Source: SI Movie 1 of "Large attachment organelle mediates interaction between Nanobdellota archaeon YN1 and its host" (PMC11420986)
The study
The authors established a two-species coculture from an acidic hot spring in Japan, consisting of a very small DPANN archaeon (Nanobdellota strain YN1) and its larger archaeal host, Sulfurisphaera ohwakuensis YN1HA. They study it with genomics, growth assays, fluorescence and electron microscopy, and cryo-tomography.

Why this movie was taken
It is the live light-microscopy view of the coculture. Unstained cells are filmed by phase contrast at room temperature, although the culture grows best at 80°C and pH 3.0; light-microscopy samples were taken on day 3 or 4 of culture. There is no fluorescent marker: cells appear dark on a grey background. In the paper, host cells are about 1–2 µm across and YN1 cells about 0.3–0.6 µm. Three panels sit side by side on black, apparently three separate fields; they carry no labels, and the paper does not say how they differ. No clock or scale bar is visible, and frame interval and playback speed are not stated.

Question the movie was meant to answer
How do the small and large cells move, if at all, both on their own and relative to each other?

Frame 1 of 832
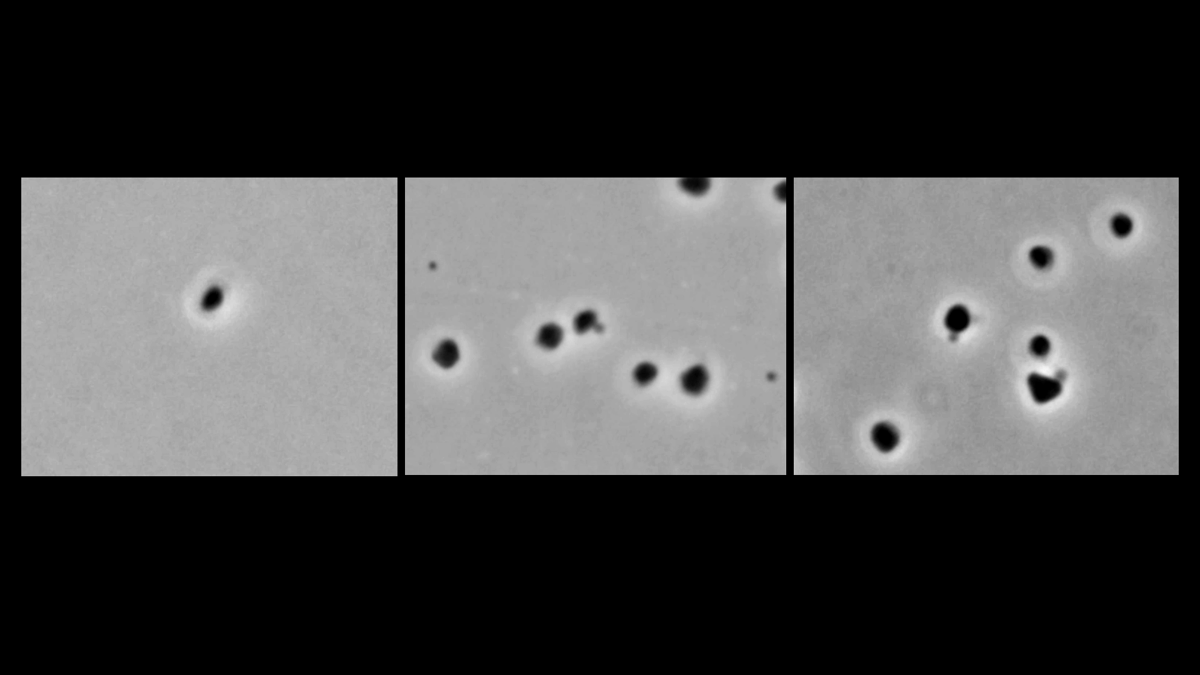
This coculture pairs a free-living-type archaeon with a much smaller partner that probably depends on it. The larger dark, roughly round cells fit the host *Sulfurisphaera ohwakuensis*. Its relatives in the Sulfolobales are lobed cocci enclosed by a protein S-layer rather than a rigid wall, and many swim with archaella, rotary filaments driven by ATP. The smaller, paler bodies fit YN1; they block less light in phase contrast because they are thin. DPANN archaea typically have reduced genomes and take metabolites from a host through surface contact, so a YN1 cell must somehow meet a host and hold on. The movie asks whether that involves active movement or only Brownian drift, at a temperature far below the 80°C optimum, where metabolism should be slowed.

At this moment the partners are in several states of association. In the middle field one host carries a small body at its edge, while two small cells lie free, well away from any host. In the right field, small bodies touch a round host and the corner of an angular one, which could be a deformed cell or several pressed together. The left field holds one slightly elongated cell with no clear partner. Contact in one frame cannot separate firm attachment from chance proximity, and motility cannot yet be judged.

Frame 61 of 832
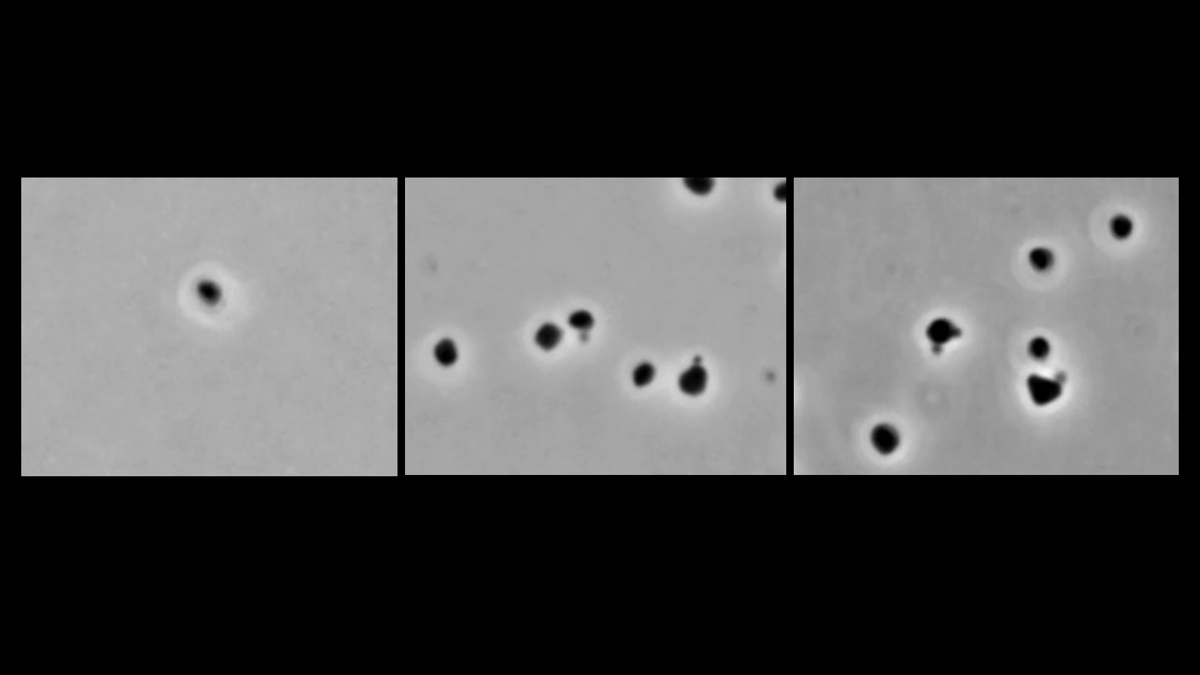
The small cells on the round host in the right field are physically held there, not just nearby. As this host drifts slightly and rocks one way and then back, two small bodies turn with it and keep roughly a quarter-turn between them, as expected if each is anchored to one patch of the host surface. The earlier note's doubt about chance contact therefore weakens here. In the middle field, another attached body swings from its host's side to beneath it.

A second middle-field host now shows a small body on top. It emerges gradually with no free cell seen approaching, so it was probably already attached and turned into view rather than newly captured. The left-field host likewise has a partner after all: as the cell reorients and softens, a pale small body shows at one end of it midway, then fades again with no free cell arriving or leaving.

The reversing, nearly non-progressive motion suits rotational Brownian motion better than archaellum-driven swimming. Most other hosts barely move, perhaps because they touch the glass. The two free small cells also stay put and then fade, probably through defocus, showing no active search for a host.

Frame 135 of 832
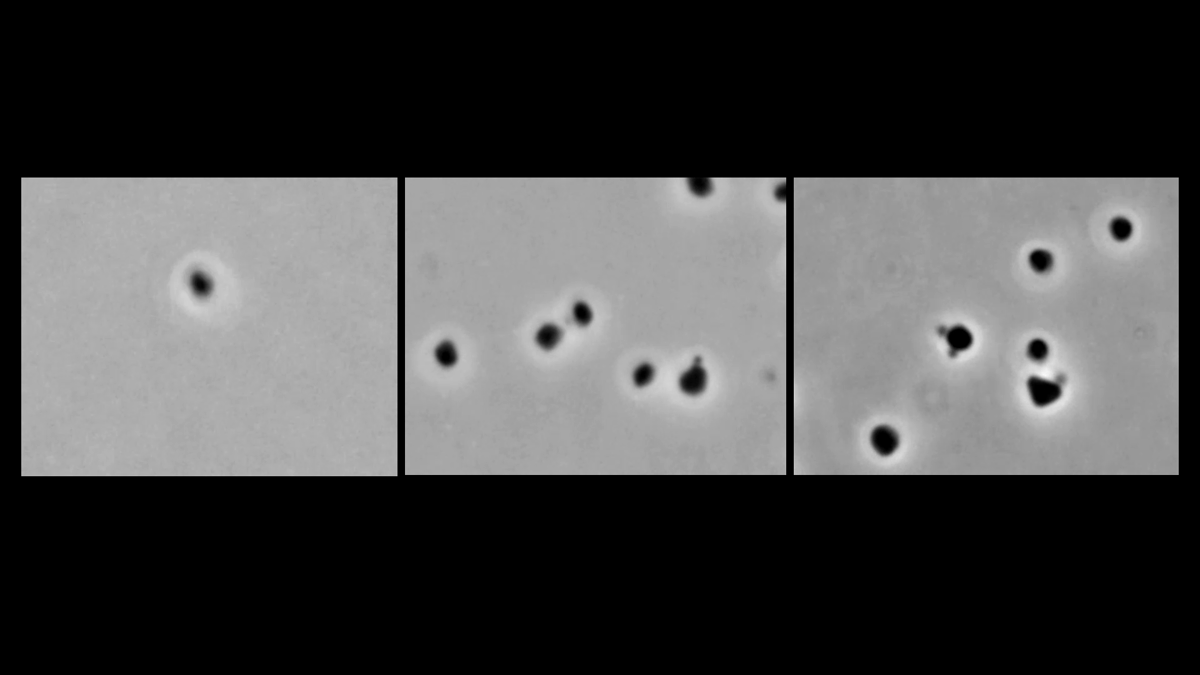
The round host in the right field now makes its largest turn so far, and its two small partners turn with it. After rocking with little net rotation, the host swings a little over a quarter-turn clockwise late in the interval. The small bodies move from its side and underside to its underside and opposite flank, staying about a quarter-turn apart. Neither crawls around the host, which strengthens the case for fixed anchoring, perhaps through an attachment organelle like the one joining the related *Nanobdella aerobiophila* to its host (PMC11104419). The host shifts by less than its own diameter, so rotational diffusion remains the simplest explanation. A tethered archaellum could also turn it, but one turn in one direction cannot show that.

In the middle field, the upper host of the close pair reorients, and its partner fades from beneath it, leaving a faint trace on the flank facing the neighbouring host. That suggests rotation out of focus, not detachment. The left-field cell blurs and sharpens again with little sideways displacement, through vertical drift or refocusing. Directed swimming is still not evident.

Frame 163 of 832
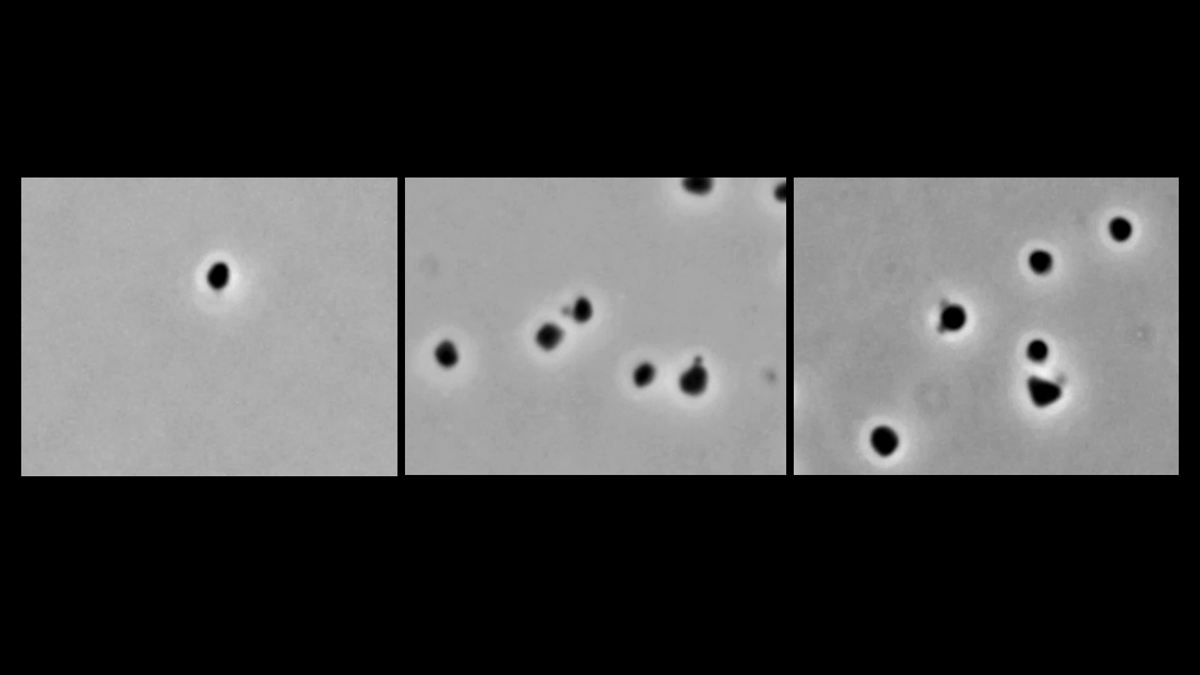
The round host in the right field keeps turning clockwise, adding roughly an eighth of a turn and carrying its two small partners to its flank and upper side. The turn is uneven, with small reversals early and at the end, so it still fits rotational diffusion better than a steadily driven, tethered archaellum. This host also shifts by more than half its diameter, mostly late; one such step does not establish swimming. Both partners stay attached through it, then look fainter, probably because the host has tilted them out of focus.

In the middle field, the small body on the upper host of the close pair sharpens again on the flank facing its neighbour. This supports rotation rather than detachment, and it stays with its host despite lying near another potential one.

The left-field cell moves about one cell width early, reorients and sharpens, then merely jiggles, without a sustained run. Most other hosts and their attached bodies hardly move.

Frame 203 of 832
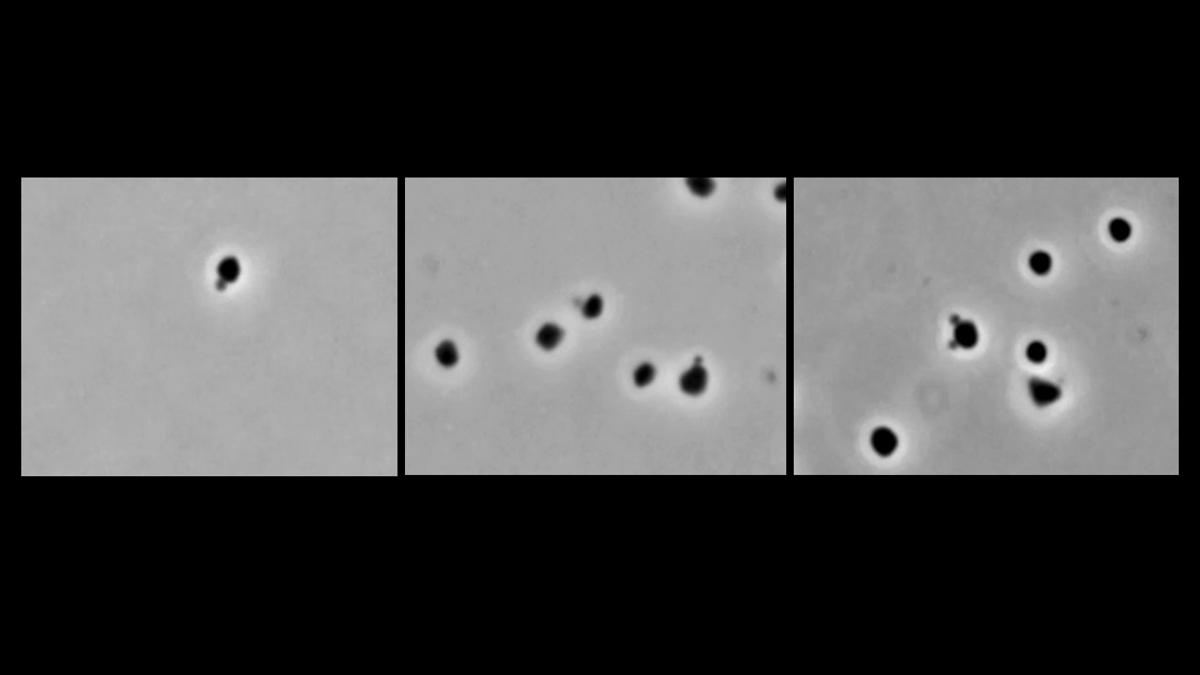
The left-field host brings its partner back into clear view, at the end of an elongated cell. It drifts about half a cell width and tilts, its outline lengthening before a distinct small body emerges at its lower flank. No free cell is seen approaching, so this is probably the same partner glimpsed near the start, hidden since then over or beneath the host or by defocus.

In the right field, the round host rocks a little further clockwise and then back, with almost no net turn, so its clockwise run was not sustained, as rotational diffusion predicts. It drifts one way and then another, ending less than a diameter away. Its partners fade and return in the same arrangement, a quarter-turn apart; the angular cell blurs too, so a focal shift probably contributes.

In the middle field, the upper host of the close pair moves away from its stationary neighbour and its partner travels with it, so the partner is tied to that host rather than bridging both. Nothing is captured, lost or seen swimming.

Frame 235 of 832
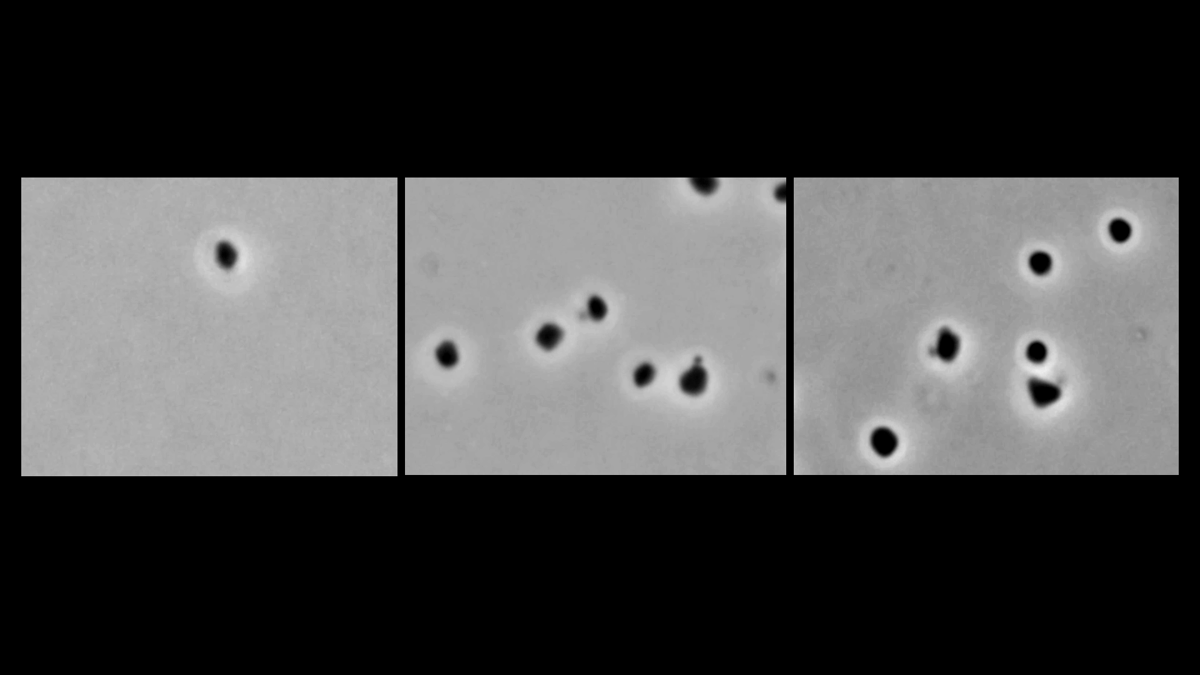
The mobile hosts are tumbling in three dimensions, and their attached partners appear and disappear as they turn. The right-field host shows this best: its lower partner vanishes first, two bodies show again on its flank and upper side after a clockwise turn, and the host then swings back, leaving one faint body on its lower flank and a bulge on top. Its outline alternates between rounder and oval, so it is probably not a true sphere, though an overlapping partner could add to this. It drifts away from the cell pair beside it by less than its own diameter. The repeated reversals still favour Brownian motion over steady archaellar drive.

The left-field host loses and regains its partner, then hides it again while drifting and blurring. The return supports occlusion or defocus over detachment, though the final disappearance remains unresolved.

In the middle field, the upper host of the close pair turns slightly, carrying its partner to its lower flank. Most other hosts stay still, and no capture is visible.

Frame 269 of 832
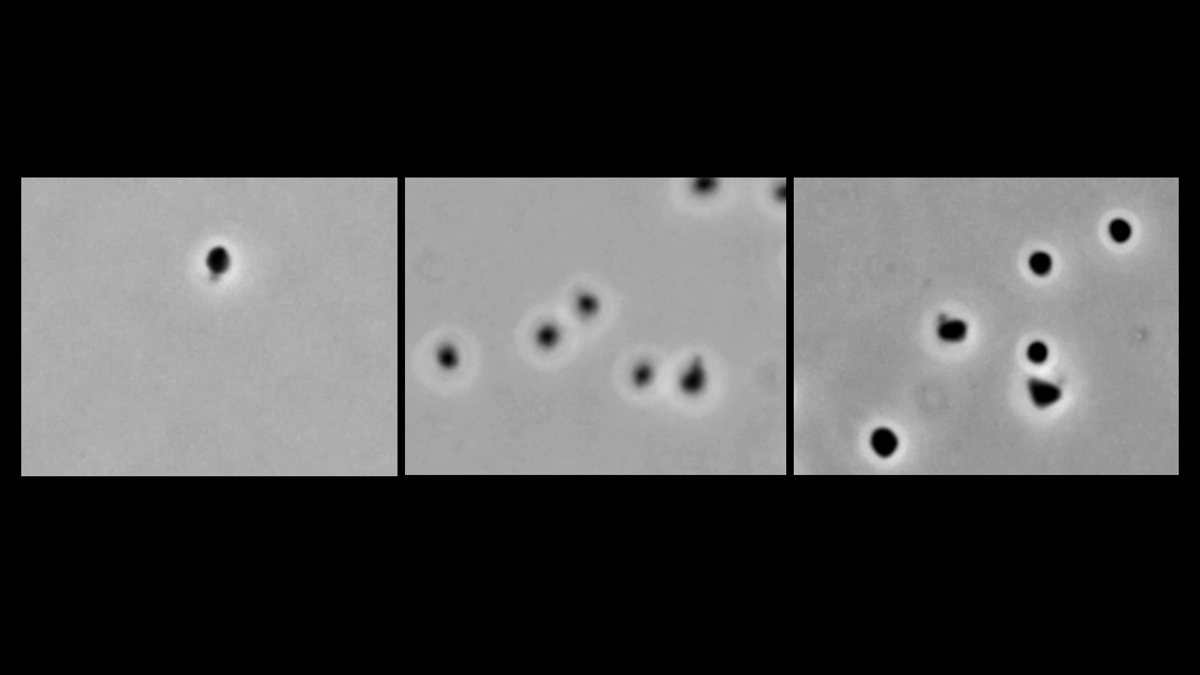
The right-field host turns clockwise again, by very roughly an eighth to a quarter turn, and both its partners ride along. Early on the two small bodies stand out clearly, one on top and one on the flank, still about a quarter-turn apart. The flank body then moves to the upper side while the top one shifts round and merges into the host's outline. The earlier "bulge on top" was therefore the second partner, and overlap probably explains much of the host's changing roundness. The host wanders in changing directions and ends less than a diameter away. Clockwise turns have recurred, but with reversals between them, so rotational diffusion remains the simpler reading.

In the left field, the partner reappears at its host's lower flank, which resolves the last note's doubt: it had been hidden, not lost. In the middle field, the close pair's partner fades as all the hosts blur together, so a focal shift accounts for it. No capture, release or directed swimming is visible.

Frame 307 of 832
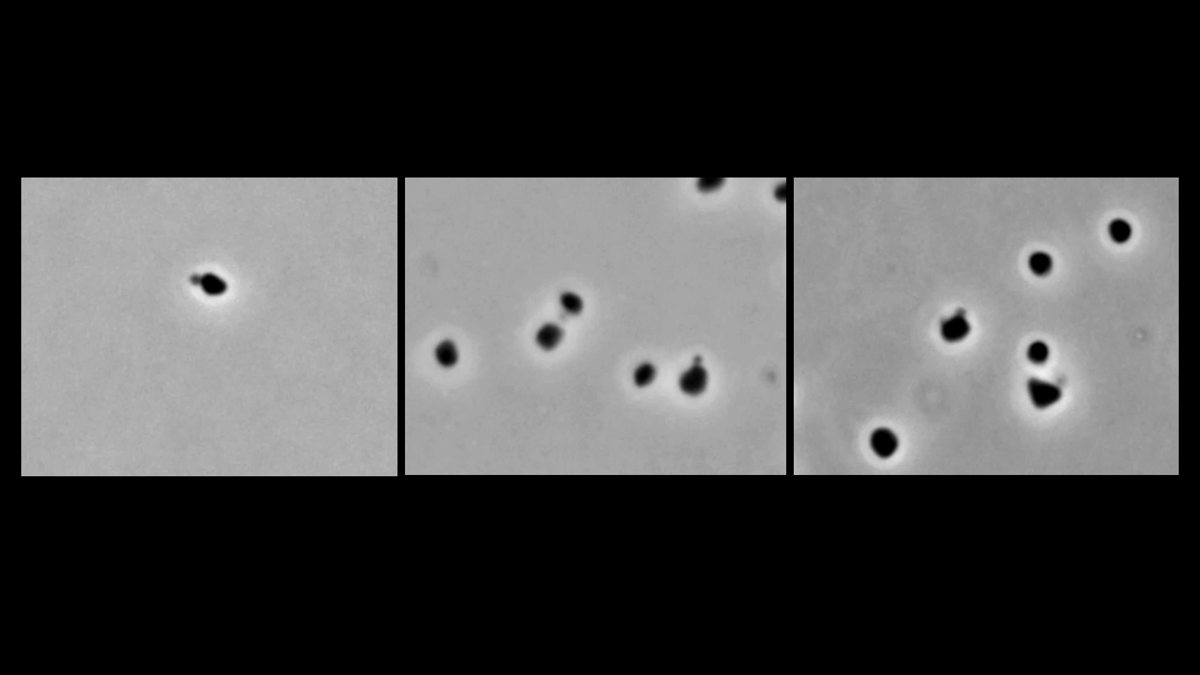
The left-field host turns clockwise by a little more than a quarter turn, and its partner stays fixed to one end. The small body swings from below the host to its flank and then slightly above it. Midway it disappears just as the host's outline becomes round, then returns as the host lengthens again. That fits an elongated cell tipping nearly end-on, with the partner anchored at a pole and hidden over or under it. The pair drifts by about one host width without a sustained run, so tumbling by Brownian motion remains sufficient, though one turn cannot exclude weak archaellar drive.

In the middle field, the upper host of the close pair moves back toward its stationary neighbour. As focus sharpens, a faint small body appears between them; it is probably the same partner, but whether it touches both hosts is unclear. A free small cell also refocuses near the field edge without approaching a host.

The right-field host rocks back, then turns clockwise late, still carrying at least one partner.

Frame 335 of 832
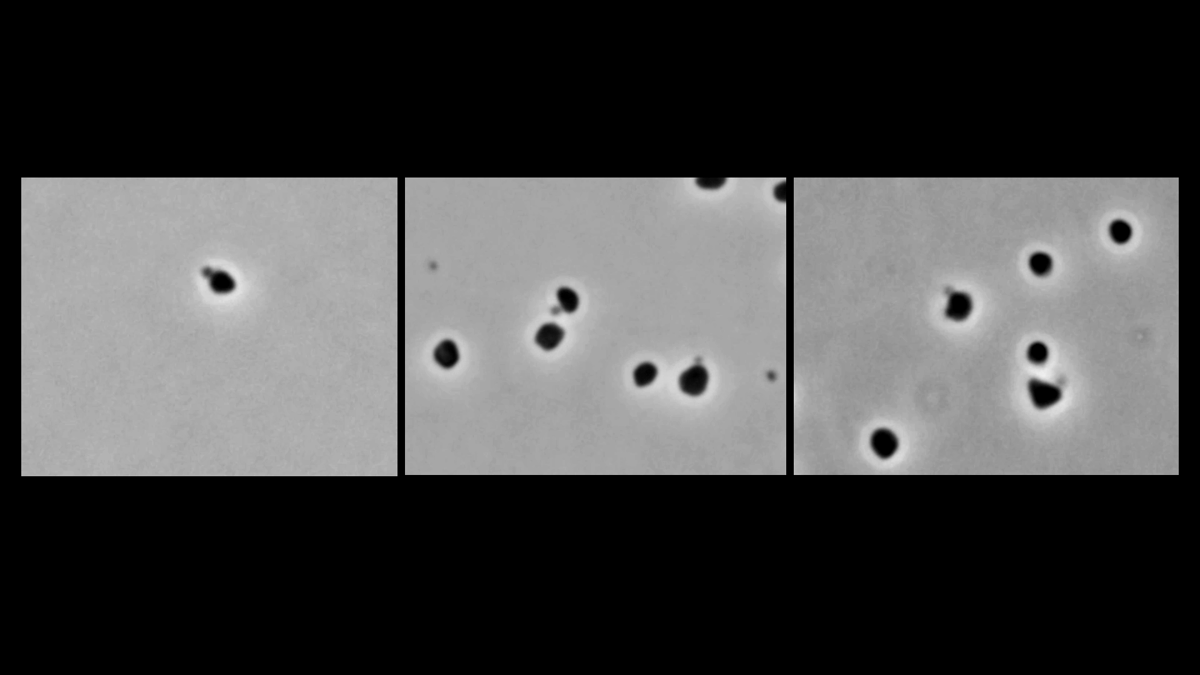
The right-field host reverses its clockwise turning, with its two small partners still attached. One body and a corner on the flank, probably the second partner, merge into the host's outline. A body then stands out clearly on the other upper side, and finally the corner reappears lower on that flank. If these are the same pair, the host has turned very roughly a sixth to a quarter counterclockwise. It also drifts by less than its diameter. This reversal further favours rotational diffusion over archaellar drive.

In the middle field, the small body swings to the outer flank of the upper host, clear of its neighbour, then back between them. This answers the last note's doubt: it is held by the upper host alone and does not bridge the two.

The left-field partner again vanishes as its host rounds up, then returns.

Two free small cells sharpen but stay in place. Bodies this small should jiggle visibly if suspended, so they are probably stuck to the glass, and their stillness says little about motility.

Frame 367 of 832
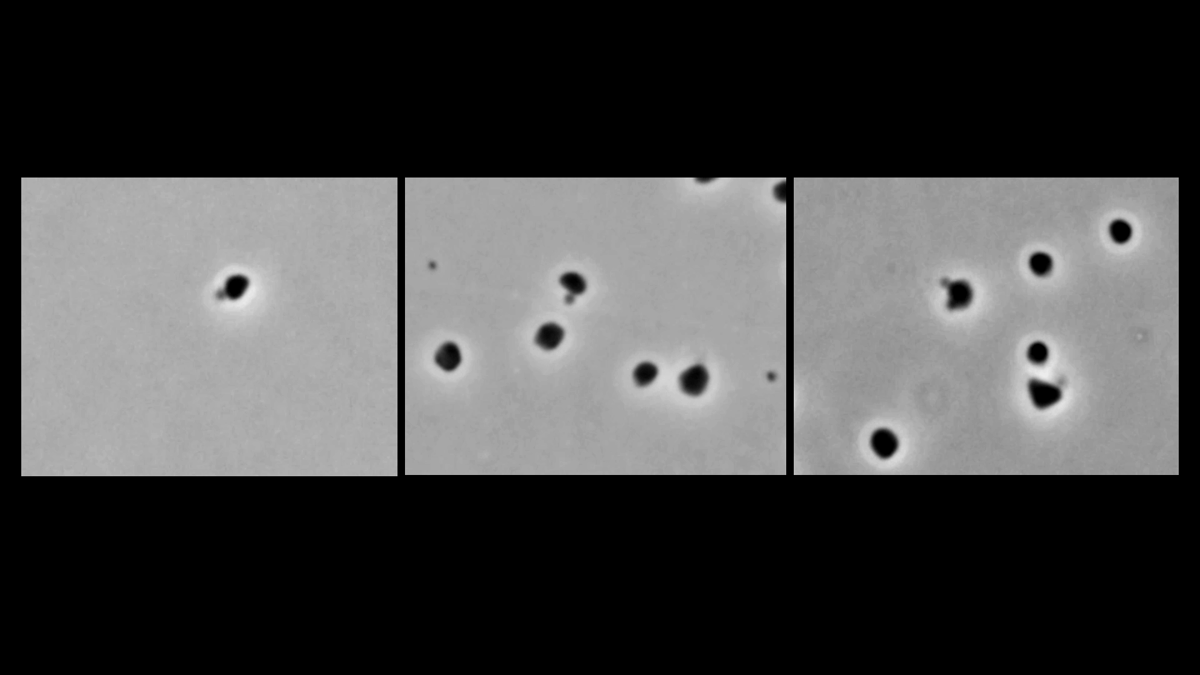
All three mobile hosts turn with their partners still fixed in place, while the stuck hosts beside them in the middle and right fields hold their positions, so stage movement is not rotating them. The left-field host turns counterclockwise by roughly a sixth of a turn, with small reversals on the way. Its partner swings from the upper flank to the lower one, always at the same end of the elongated cell, which supports anchoring at a pole. The pair drifts less than one host length, with no run.

The right-field host swings counterclockwise, then back clockwise. Both partners now stand out together, about a quarter-turn apart, strengthening the earlier reading that they are the same pair.

In the middle field, the upper host moves away from its neighbour by under one diameter and its partner goes with it, turning underneath; again, it does not bridge the two hosts. Another host, at the margin of this field, is mobile too and slips mostly out of view; no partner shows on its visible part.

This reversing motion still suits Brownian tumbling, though weak archaellar activity is not excluded. The free small cells stay put.

